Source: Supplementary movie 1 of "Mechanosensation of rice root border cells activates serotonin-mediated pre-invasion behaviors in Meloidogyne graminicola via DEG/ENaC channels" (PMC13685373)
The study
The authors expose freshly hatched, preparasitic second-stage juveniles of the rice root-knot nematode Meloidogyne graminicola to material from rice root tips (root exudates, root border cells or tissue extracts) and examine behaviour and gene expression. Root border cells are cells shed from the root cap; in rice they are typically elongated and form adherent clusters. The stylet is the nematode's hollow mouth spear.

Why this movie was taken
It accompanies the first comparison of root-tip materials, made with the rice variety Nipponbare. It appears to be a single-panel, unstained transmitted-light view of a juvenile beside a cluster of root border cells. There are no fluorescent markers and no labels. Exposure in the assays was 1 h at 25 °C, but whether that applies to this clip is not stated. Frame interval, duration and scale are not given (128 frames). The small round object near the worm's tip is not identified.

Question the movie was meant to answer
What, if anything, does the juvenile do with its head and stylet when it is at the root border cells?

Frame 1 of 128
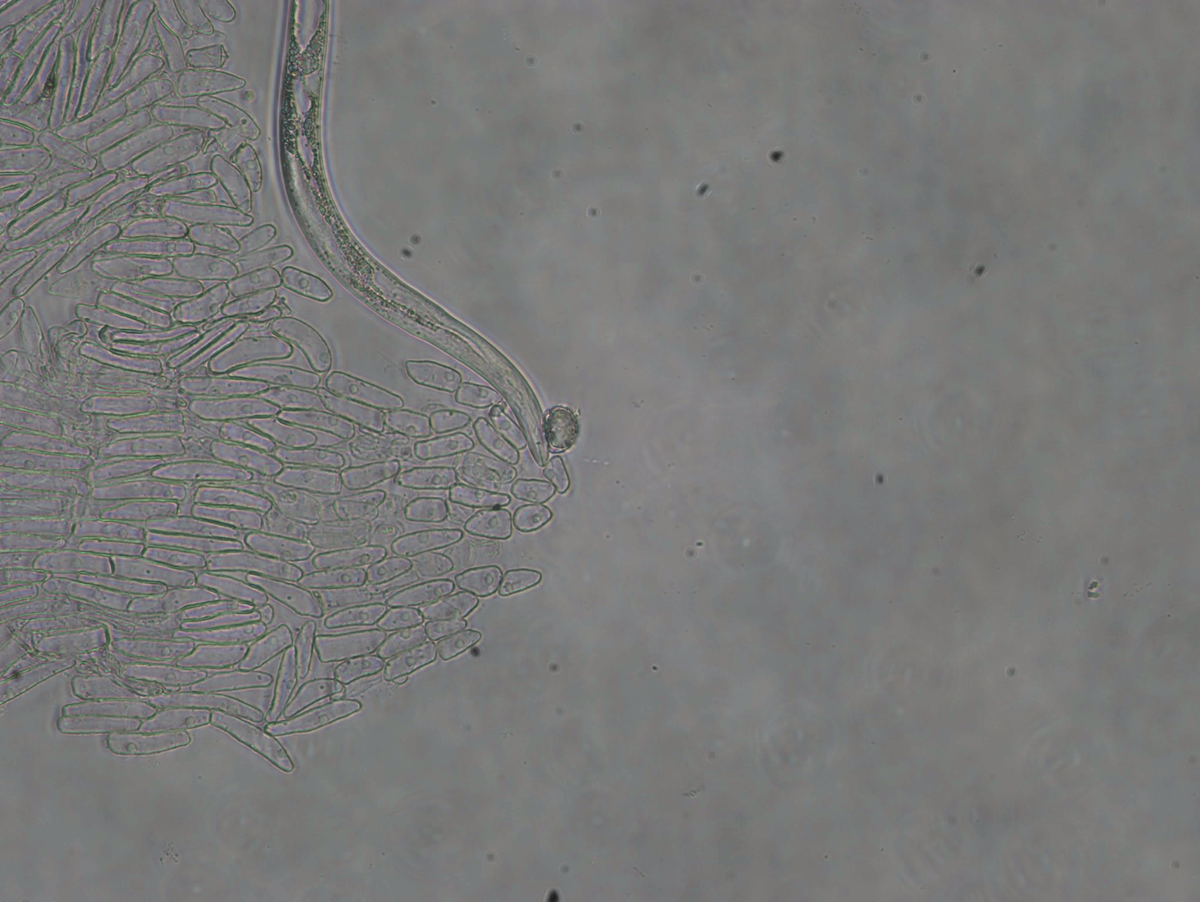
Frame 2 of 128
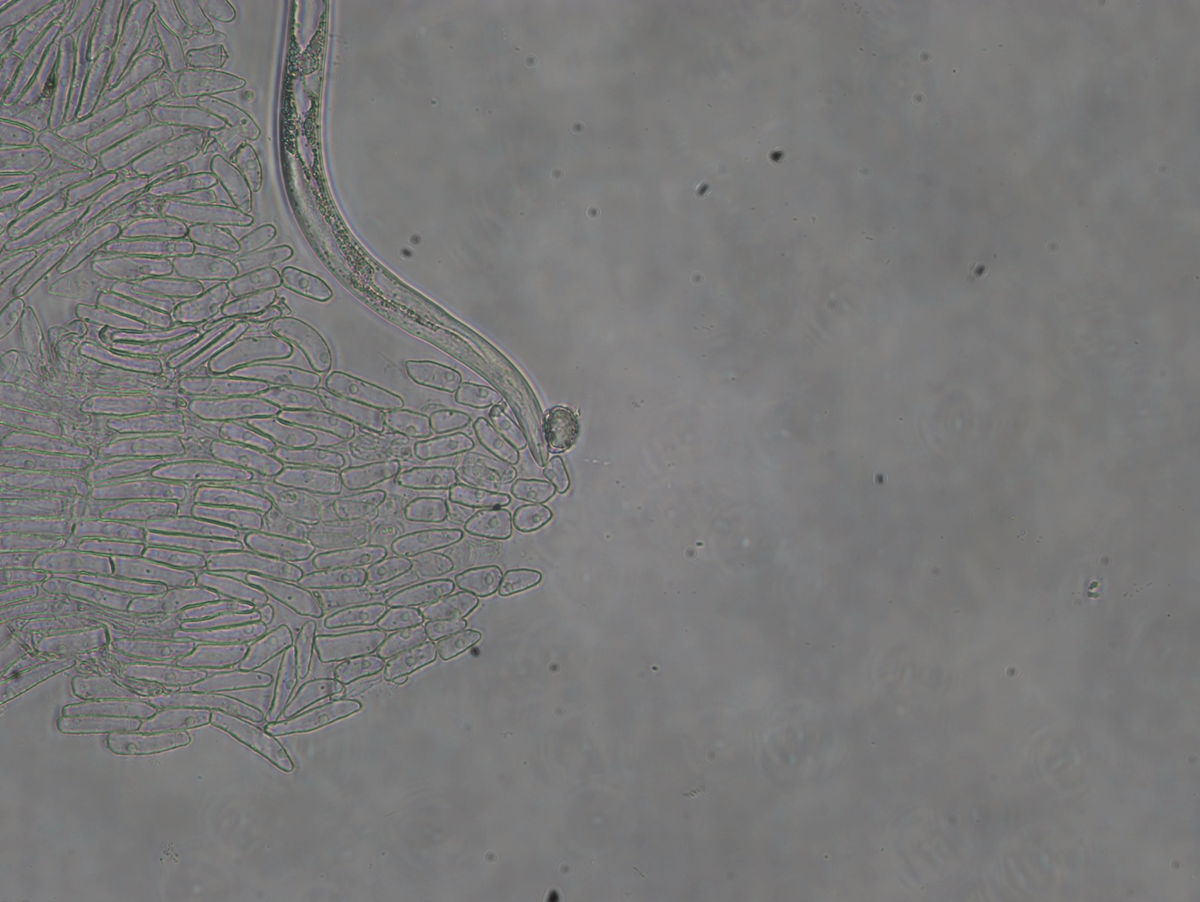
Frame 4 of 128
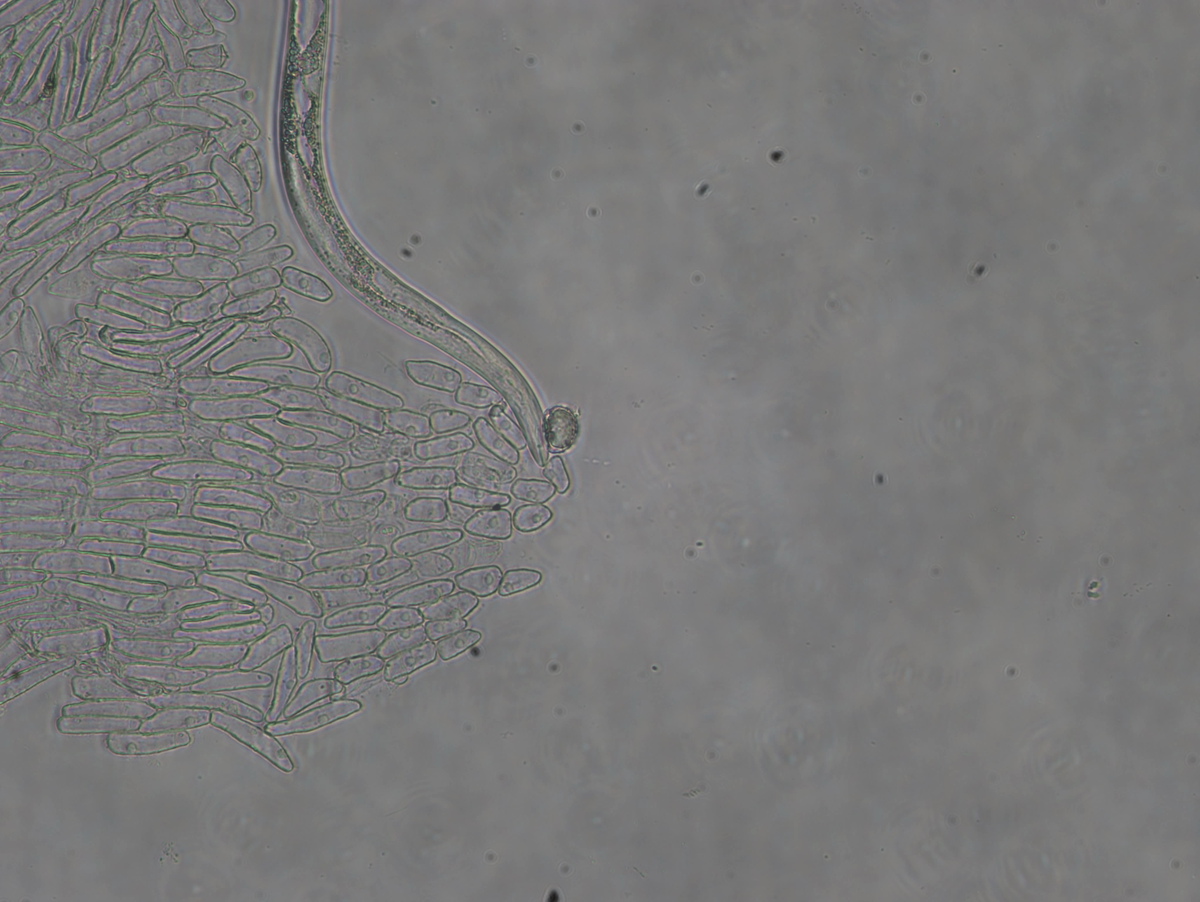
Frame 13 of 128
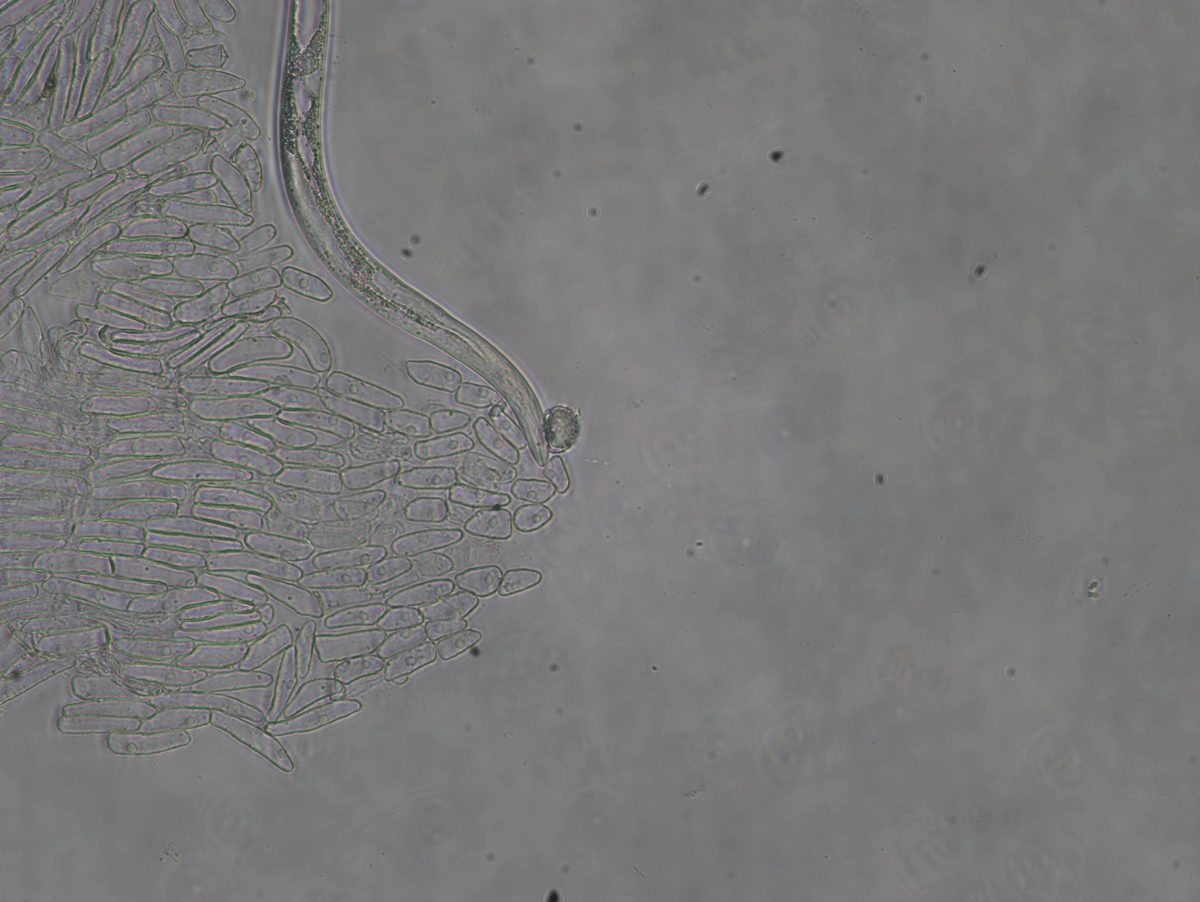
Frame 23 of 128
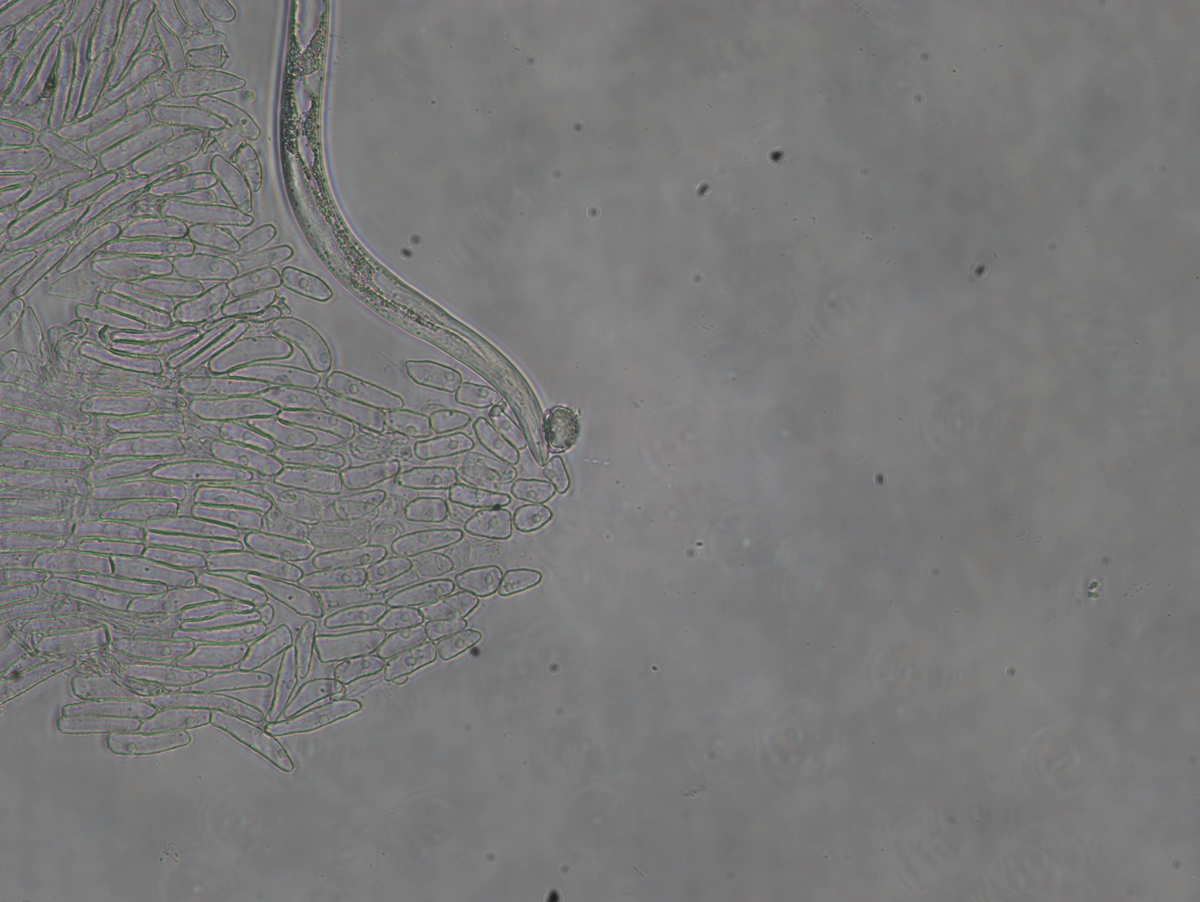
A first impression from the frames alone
Stylet thrusts repeatedly while the head and trunk stay parked. Seen (notes made at higher magnification; the contact sheets do not resolve the stylet): about 34 forward strokes of the basal knob, while the head outline, lip contact and body curve stay nearly fixed. Established: crawling uses body-wall muscles and thrusting uses stylet protractors, so the two can be controlled separately. Inference: the worm has stopped searching and switched to a local probing programme at border cells, with no intact root present. The background says nothing about this combination of no head sweeping and sustained thrusting. Thrusting is already under way at the first frames, so its onset and trigger are not recorded.

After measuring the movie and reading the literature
Worm holds still while its mouth spear thrusts
In one clip of one young rice root-knot worm beside loose root cells, the mouth spear thrusts 34 times while the head and visible body stay almost still; the paper already reports the thrusting, and the clip cannot show whether the root cells made the worm stop.

What cannot be tested comes first. Saying that this worm stopped searching because it met border cells needs a view before contact, and worms in water and at inert beads. There is one movie of one worm, already thrusting at frame 1, so that claim stays untested.

What the animal does (1 of 1 worm). A rice root-knot juvenile lies with its lips, in projection, at the edge of a raft of border cells. Its stylet moves back and forth throughout: 34 strokes, spread evenly (12, 11, 11 by thirds), about one every 3.8 frames, with a longest gap of seven frames. Travel is about 3 px along a 23 px stylet. Tracking 200 features of the raft in a similar way never gave more than 17 peaks, and strokes ignore the 12-frame refresh of the file. Only the stylet, the tissue just behind it and the lip move with the strokes.

The head is still. Its outline jitters by 0.022 px SD or less, whereas an imposed 0.5 px sway was readily recovered; over the clip the lip edge ranges 0.43 px and the head 0.17 px. Against perfect stillness, the trunk slides sideways about 1.5 px, almost exactly linearly, while nearby cells hold position. One body edge is noisier (step 0.18 px), and one head edge follows the strokes very faintly. The rear is out of view. The stylet is not seen entering a cell, and the nearest cell wall does not move with it.

What it means. Thrusting with a quiet head and visible body is shown, in this worm. Its cause is not. The likeliest account is the serotonin-type pre-invasion state, but a still worm is also the only kind whose stylet can be filmed, and the raft, coverslip or adjoining sphere may restrain it.

How it stands against print. The paper cites this movie for the thrusting, counts thrusts at several cell densities and reports none in water. It does not measure head sweep or crawling at border cells, though it cites serotonin as suppressing locomotion and leaves thrusting versus locomotion for later. Elsewhere, a related species thrusts in root exudate or serotonin without a root, serotonin drives the stylet of a cyst nematode, and pea root-cap exudate lowers head oscillation in M. incognita. Figure images were not available.

Verdict: a real, well-measured observation; mostly the paper's own result. What is left is an unscored posture in one animal, an expected pairing with an untested cause.

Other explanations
1. Selection: the operator filmed a worm that happened to be still, because only a still worm's stylet can be followed at this magnification. For: one showcase clip, starting mid-behaviour. Against: nothing in the movie. About 40% as the main reason for the pairing; compatible with the best explanation. Untested.
2. Mechanical restraint: wedged under the coverslip, stuck in mucilage, or held by the dark sphere beside its head. For: head and sphere abut; the head is stiller than the trunk, and the trunk's almost perfectly linear slide (R2 1.0) looks passive. Against: no struggling or flexing, which a restrained active worm would be expected to show (inference). About 20%. Untested.
3. Slow pushing, with the body anchoring the lips. For: trunk slide. Against: the slide is sideways, neighbouring cell edges drift 0.07 px or less, and the lip ends slightly farther back rather than forward. About 10%.
4. Root-cap-induced quiescence as in pea. For: pea root-cap exudate lowers head oscillation in M. incognita. Against: thrusting was not described with it in the passages read, and the present authors contrast rice with pea. About 10%.
5. Codec, focus or tracking artefact. Against: 0 of 200 null features reach 34 peaks; codec-phase, time-shift and synthetic-sway checks. Under 1%.
Rivals 1-4 can overlap, so these do not sum to 100.

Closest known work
Nearest opened: PMC13685373 (source). Same worm species, cells and thrusting. Left as new: only the unscored stillness of head and visible body during thrusting, in 1 worm.
PMC4286403 (opened, passages): pea root-cap exudate lowers head-oscillation counts in M. incognita and H. glycines. Same: root-cap product, quieter head. Differs: pea, cell-free exudate, no thrusting in the passages read.
PMC3625231 (opened, passages): M. incognita juveniles thrust in Arabidopsis root exudate (8.5 per 30 s) and 5 mM serotonin (13.4 per 30 s), 1.3 per 30 s in water. Same: thrusting without an intact root. Differs: soluble cue, no posture found.
PMC7556481 (opened, passages): serotonin drives thrusting in Globodera pallida; its MOD-1 receptor restores serotonin paralysis in C. elegans. Same: one transmitter able to drive the stylet and arrest a body. Differs: drugs, different species for the two effects, no joint tracking.
PMC5344539 (opened, passages): serotonin-evoked thrusts counted in M. incognita and G. pallida; no posture score found.
PMC8791010 (opened, passages): Globodera hatched in root exudates disperse less; no thrusting found.
PMC3661448 (opened, passages): nothing on plant-parasite stylets found.
PMC6525623: could not be opened.
Masler 2007, Zhao et al. 2000 and Yang et al. 2023 were met only as citations.

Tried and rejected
A darkest-pixel tracker locked onto the dark sphere beside the head and was replaced. Codec timing: no link to strokes. Serial dependence of stroke intervals: lag-1 r -0.02. Stroke-locked motion elsewhere in the worm or raft: none found beyond the anterior end. Per-stroke deformation or piercing of the neighbouring cell: none visible. Trunk drift as a crawling wave: rejected, it is linear in time. Rate per minute: rejected, since no frame interval is given; assuming the paper's 41.7 per min would give a 49 s clip, which is circular. First seven null lines included two with false peaks, so they were replaced by 200 features.

